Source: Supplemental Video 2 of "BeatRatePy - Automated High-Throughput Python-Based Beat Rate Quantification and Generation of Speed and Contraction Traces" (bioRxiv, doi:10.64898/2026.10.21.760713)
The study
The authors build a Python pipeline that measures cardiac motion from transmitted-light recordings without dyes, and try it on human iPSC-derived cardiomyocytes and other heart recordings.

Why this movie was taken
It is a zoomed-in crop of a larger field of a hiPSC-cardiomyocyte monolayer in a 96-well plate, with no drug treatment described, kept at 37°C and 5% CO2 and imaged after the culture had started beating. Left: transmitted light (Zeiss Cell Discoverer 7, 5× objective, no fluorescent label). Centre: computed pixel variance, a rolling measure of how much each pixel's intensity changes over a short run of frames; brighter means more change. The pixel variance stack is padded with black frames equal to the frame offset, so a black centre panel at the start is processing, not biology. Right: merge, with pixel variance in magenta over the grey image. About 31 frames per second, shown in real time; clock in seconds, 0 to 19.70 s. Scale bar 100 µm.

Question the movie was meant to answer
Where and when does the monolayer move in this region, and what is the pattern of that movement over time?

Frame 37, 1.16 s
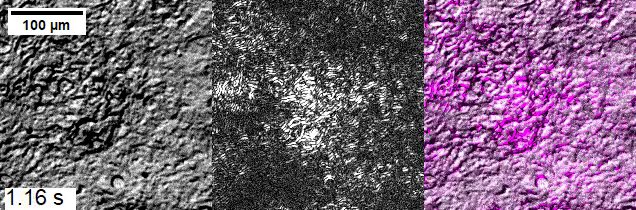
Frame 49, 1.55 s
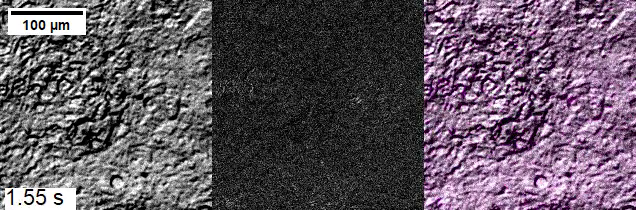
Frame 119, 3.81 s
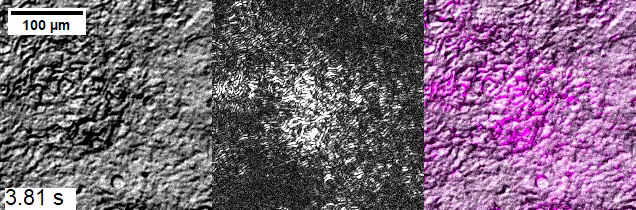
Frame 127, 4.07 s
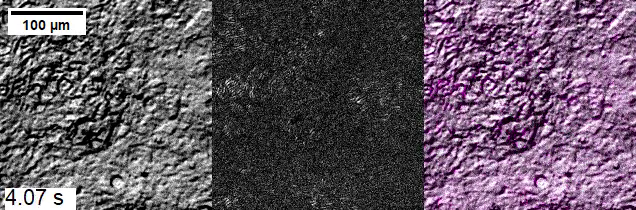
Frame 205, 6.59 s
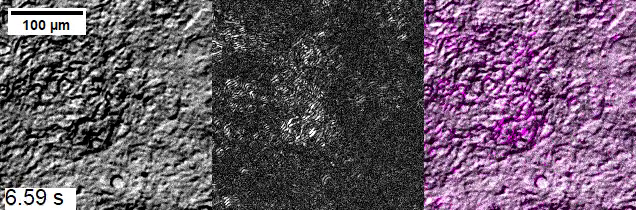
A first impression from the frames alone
Two separate sites turn back toward rest while the patch is still held contracted. Late in shortening the small site dims, then brightens again or persists when nearly everything else has gone quiet (frames 49, 127, 210, 529, faintly 611). My tracking notes show that both it and the flank cluster are by then sliding back while the patch keeps its contracted folds. This recurs in all eight beats, so it is a stable local property, not noise. The sheet is therefore not in one mechanical state: some cells lengthen or slide back while neighbours still pull. Inference: these could be weaker cells yielding to stronger neighbours, cells with a shorter calcium transient or action potential, or local elastic recoil. A whole-field trace would merge this into the tail of the contraction peak.

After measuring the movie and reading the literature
Heart-cell sheet yields locally while its centre holds
In one recorded heart-cell sheet, some spots start sliding back within about a quarter of a second of each beat while tissue beside them stays displaced until about half a second after onset, a repeatable local pattern that looks like a tug-of-war between neighbours, although its cause was not tested.

The cause is not tested: these movies hold no calcium, voltage or force signal, and there is one well. S1 is the same recording and S3 could not be tracked, so nothing is replicated.

What is seen is firm. The sheet contracts about every 2.6 s, is held for about half a second, and relaxes. The first reader thought two places turn back during the hold while a creased patch stays put. Vectors from the raw transmitted light agree. By 0.4-0.6 s after onset the small site kept 51-61% of its first displacement and the flank 67-76%, in 8/8 beats; the patch kept 103-125%. Block cross-correlation agrees, and synthetic warps with resting noise show the tracker does not invent a return. The variance panel lags about six frames, but the vectors reverse, so an edge crossing pixels is excluded. The second brightening itself is weak.

The mechanical picture needs changing. The patch is not the puller: its area is stretched 3.6% in the hold (7/7). The puller lies up and left, where area falls about 11%. The flank slides back while shortening further (7/7), so it is not lengthening. Return covers 36-42% of the moving crop per beat, not two sites.

The most telling place is the right edge. It moves 1.0-1.6 px, is back at rest in the hold (8/8), then lies nearly 2 px beyond rest as the upper-left releases (7/7). Upper-left shortening peaks at phase 8-15; the right edge peaks at phase 24-25, in 7/7 beats at all four smoothing scales, and the small site at 24-26. Cells with merely shorter activity should shorten most early. I infer that these two places are held out by a stronger neighbour and shorten when it yields; compression by neighbours is not excluded.

Against this: the flank shows no such late peak (0-2 of 7 beats), the small site's stretch in the hold disappears at the coarsest scale (4/7), and reversal past rest covers only 11-21% of the moving crop per beat.

The source paper does not report it. Figure 1 has whole-field traces and Supplement Figure 1 only screenshots. The phenomenon is known in kind: PMC9299844 described multi-peaked beside single-peaked regions in hiPSC sheets on rigid surfaces, with uniform action potentials and a stretching model. What is left as new is direction, local strain and reversal past rest, in one well. Side finding: the first two beat rates in Table 1 look swapped.

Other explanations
1. Shorter action potential or calcium transient at the returning sites: about 12%. For: early return; the flank's timing does not speak against it. Against: site and right edge shorten most late, 7/7 beats, and comparable sheets show multiphasic motion with identical action potentials (PMC9299844). Untested here.

2. Passive tissue towed, recoiling, then compressed by neighbours: about 18%. For: return and overshoot need no local activity. Against: 3.6-7.0% late shortening at the right edge, depending on smoothing, is more than recoil to rest, but compression could supply it. Not separable here.

3. Edge crossing pixels at constant velocity, or variance-window lag: <2%. The variance panel best matches a 6-frame difference, but vectors from raw transmitted light reverse.

4. Focus or height change, or stage shift: about 3%. For: patch brightness rises from 40 to 60 and its match quality drops to 0.76 in the hold. Against: site and flank brightness and contrast stay nearly constant, and sites move in different directions. It weakens the patch strain more than the site or flank return.

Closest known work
Nearest: PMC9299844 (opened), J Physiol 2021. hiPSC-CM monolayers on glass or plastic show single-peaked regions beside multi-peaked ones at about 100 µm scale, constant from beat to beat, with synchronous start and identical action potentials; much reduced on detachment, absent on hydrogel. A model has high-calcium cells shortening, neighbours stretched, then re-stretching. Same: preparation, scale, repeatability, phenomenon. Left as new: displacement direction, measured local strain, and return past rest, none found in the passages read; all from one well here.

PMC7511828 (opened): motion vectors in hiPSC-CM sheets; relaxation starts at the centre, which is suggested to be passively stretched. Differs: no return during the hold in the passages read.

PMC13574337 (opened), eLife 2026: sarcomeres in single hiPSC-CMs compete in a tug-of-war and extend past rest, more so on stiff gels. Differs: one scale down, largely stochastic; here fixed in place over the recording.

PMC5805275 and PMC13378479: search results only, not opened.

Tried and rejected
First synthetic test used a noise frame from a contracted phase and gave inflated displacements; redone with resting frames. Spheroid tracking rejected: blurred, resting noise 0.3-0.9 px. S1 retained-fraction map (42% of moving area <0.75) is at the limit of resolution (about 0.2 px of motion) and not relied on. Two-peaked displacement traces (29% of crop) are support only. 'Flank shortens most at the end of the beat' was dropped: 0-2 of 7 beats. 'Small site is stretched in the hold' was narrowed to fine scales: 4/7 beats at sigma 16. Literature searches returned nothing closer than PMC9299844.

